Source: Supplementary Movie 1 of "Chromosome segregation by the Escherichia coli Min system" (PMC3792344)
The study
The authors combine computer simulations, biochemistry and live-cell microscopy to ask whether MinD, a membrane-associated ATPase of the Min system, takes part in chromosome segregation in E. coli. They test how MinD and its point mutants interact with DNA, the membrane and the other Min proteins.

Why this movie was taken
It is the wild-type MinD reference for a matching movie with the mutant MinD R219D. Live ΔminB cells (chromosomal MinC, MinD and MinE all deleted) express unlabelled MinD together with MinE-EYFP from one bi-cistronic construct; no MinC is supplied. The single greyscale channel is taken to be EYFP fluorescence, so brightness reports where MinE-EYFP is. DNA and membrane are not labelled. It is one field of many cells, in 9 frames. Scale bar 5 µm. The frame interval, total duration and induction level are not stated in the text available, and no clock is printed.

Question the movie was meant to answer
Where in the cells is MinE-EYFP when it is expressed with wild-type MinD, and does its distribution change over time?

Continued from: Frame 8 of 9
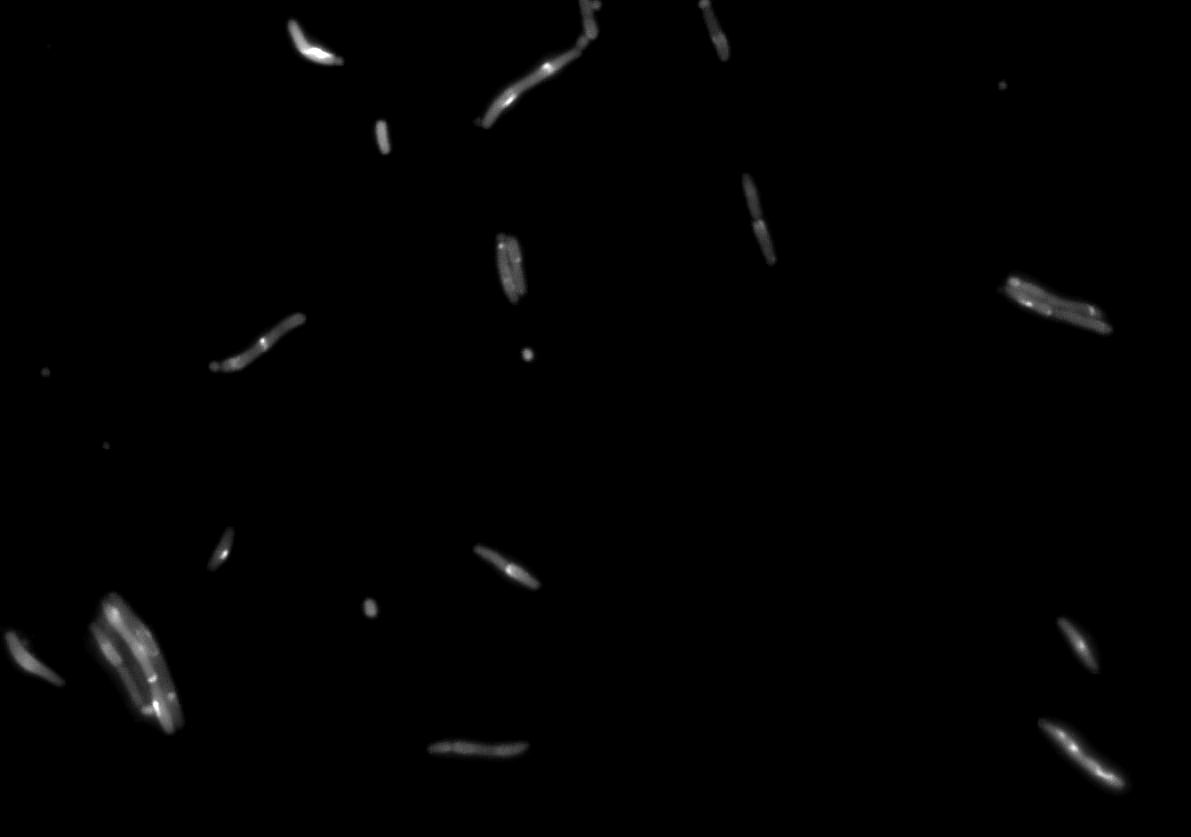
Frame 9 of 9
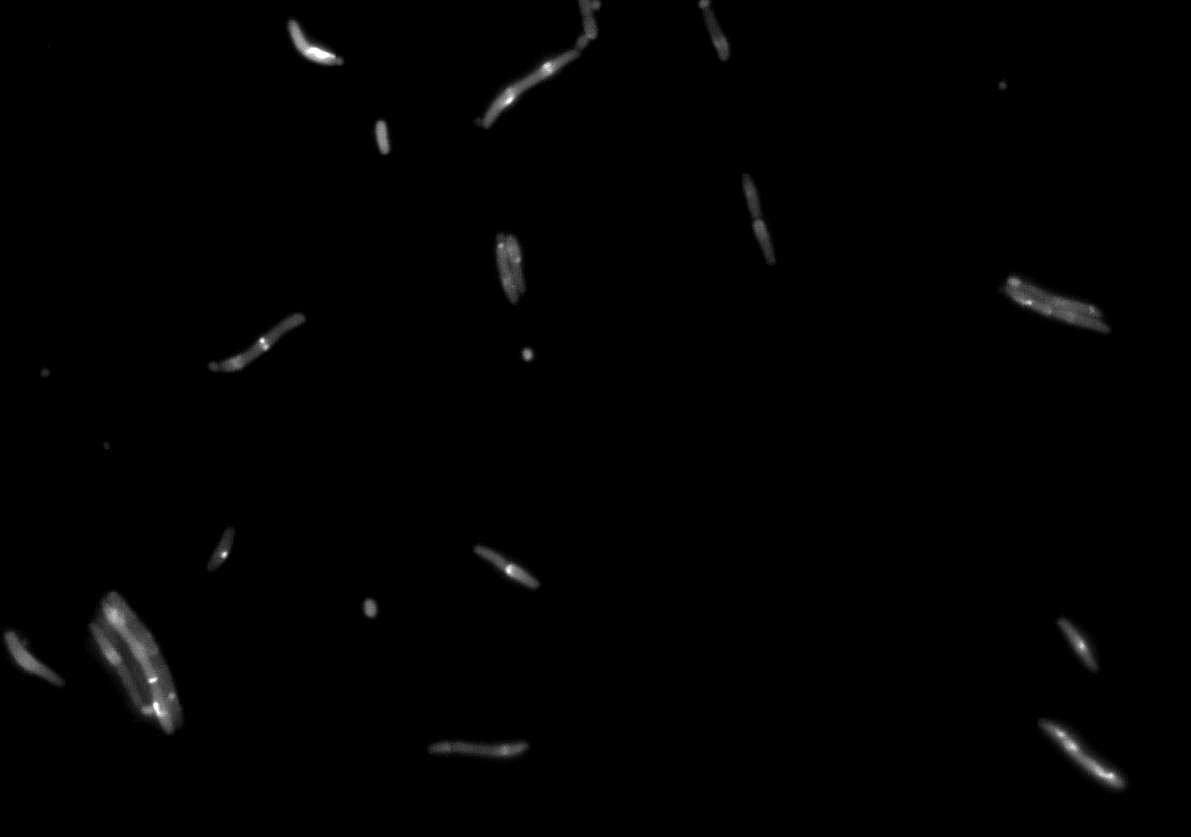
MinE-EYFP completes another switch in the long, gently curved cell: the part it occupied in frames 5 to 7 has emptied and the far end has refilled, with a dense band at the new zone's edge, as in frame 3. The slender outer cell of the packed group keeps its upper patch, which gathers against midcell as MinE probably concentrates at the edge of membrane-bound MinD, and the rod at the top edge keeps its free-end zone. The wide rod's middle starts to empty again.

The rod with a midcell accumulation strengthens the border of its occupied half. In the budded filament, the midcell band resolves into two foci on opposite sides, as in frame 4, which supports a rearranging ring seen side-on. The short dim rod's focus tightens without moving, so a slow pool or aggregate remains possible there.

Across the movie, MinE-EYFP with wild-type MinD occupies diffuse, zonal and band-like states, and several cells empty and refill the same zone without MinC. That supports oscillation, although MinD is unseen. A cycle takes about four frames in the wide rod and roughly five to seven in the slender cell, the top rod and the curved cell, but the unstated frame interval prevents converting this into seconds.

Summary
MinD and MinE form a self-organising membrane oscillator. From other work, ATP-bound MinD binds the membrane and recruits MinE, which triggers hydrolysis and releases MinD to rebind elsewhere. Only MinE-EYFP is visible here; no time unit is known, so times are frame numbers.

The slender outer cell of the packed group held more MinE-EYFP in its lower half in frame 1, its upper half in frames 2–4, its lower half in frames 5–6 and its upper half again in frames 7–9, usually with an edge near midcell. The rod at the top edge filled its inner part in frame 1, its free end in frames 2–4, its inner part in frames 5–7 and its free end in frames 8–9; in frames 4 and 7 the zone drew back to its own end before the switch. The long, gently curved cell moved its signal from one side (frame 1) to the far end (frames 2–3), back (frames 5–7) and over again (frame 9). The wide rod of the packed group, about 10 µm long, alternated between its middle (frames 4 and 8) and its ends (frames 2 and 6).

Other cells kept midcell foci or patches that rearranged slowly. The three switching cells began nearly in step but made their last switch one after another, so each probably keeps its own period.

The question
With wild-type MinD, MinE-EYFP is diffuse in most cells and also concentrates in half-cell zones, probable rings or borders near midcell, polar spots and patches along filaments. Its distribution does change: in four cells, zones empty and refill, as oscillation predicts and fixed aggregates would not. One zone dims as its partner brightens, so protein moves rather than being made or lost; the field as a whole fades by about a third, probably through bleaching.

The movie therefore answers clearly that localisation is dynamic in some cells, with a cycle of about four frames in the wide rod and five to seven in the others. Several frames per cycle, with zones seen to fill, sharpen and shrink, make undersampling an unlikely explanation there. It answers only partly whether this is regular oscillation throughout the population: MinD is unseen, each cell gives only one or two cycles, the unknown interval prevents a period in seconds, and many cells show no switching. The matching R219D movie also contains cells that switch ends, so switching itself does not set wild type apart.

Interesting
First, the tiny round bodies and the short bright rod stay evenly filled throughout. The round bodies, about 1 µm or less, may be too short for a pattern; the rod, near 2.7 µm, is close to the length at which wild-type cells oscillate (PMC11613459), so its MinD:MinE balance may matter more. In some short cells MinD is known to vary in time but not along the cell (PMC11613459). Confidence is moderate for the observation, low for the cause. Faster imaging with labelled MinD, sorted by cell length, would test it.

Second, the constricted rod loses its polar spot abruptly between frames 6 and 7, and by frame 9 MinE-EYFP is concentrated beside the constriction in that half, while the other half stays dimmer and unchanged. Constriction may be partitioning the Min pool unequally. Confidence is low, from one cell. Photobleaching one half would show whether the halves still exchange protein.

Third, the short dim rod builds a lasting focus near midcell from frames 3 to 9, while the budded filament's midcell signal alternates between a spot and paired foci. These could be slow or stationary MinE rings, or aggregates: C-terminal EYFP makes MinE prone to aggregation and a poorer activator of MinD, while still permitting oscillation (PMC7276532). Confidence is low to moderate. Photobleaching recovery, z-stacks and a MinD-free control would separate them.

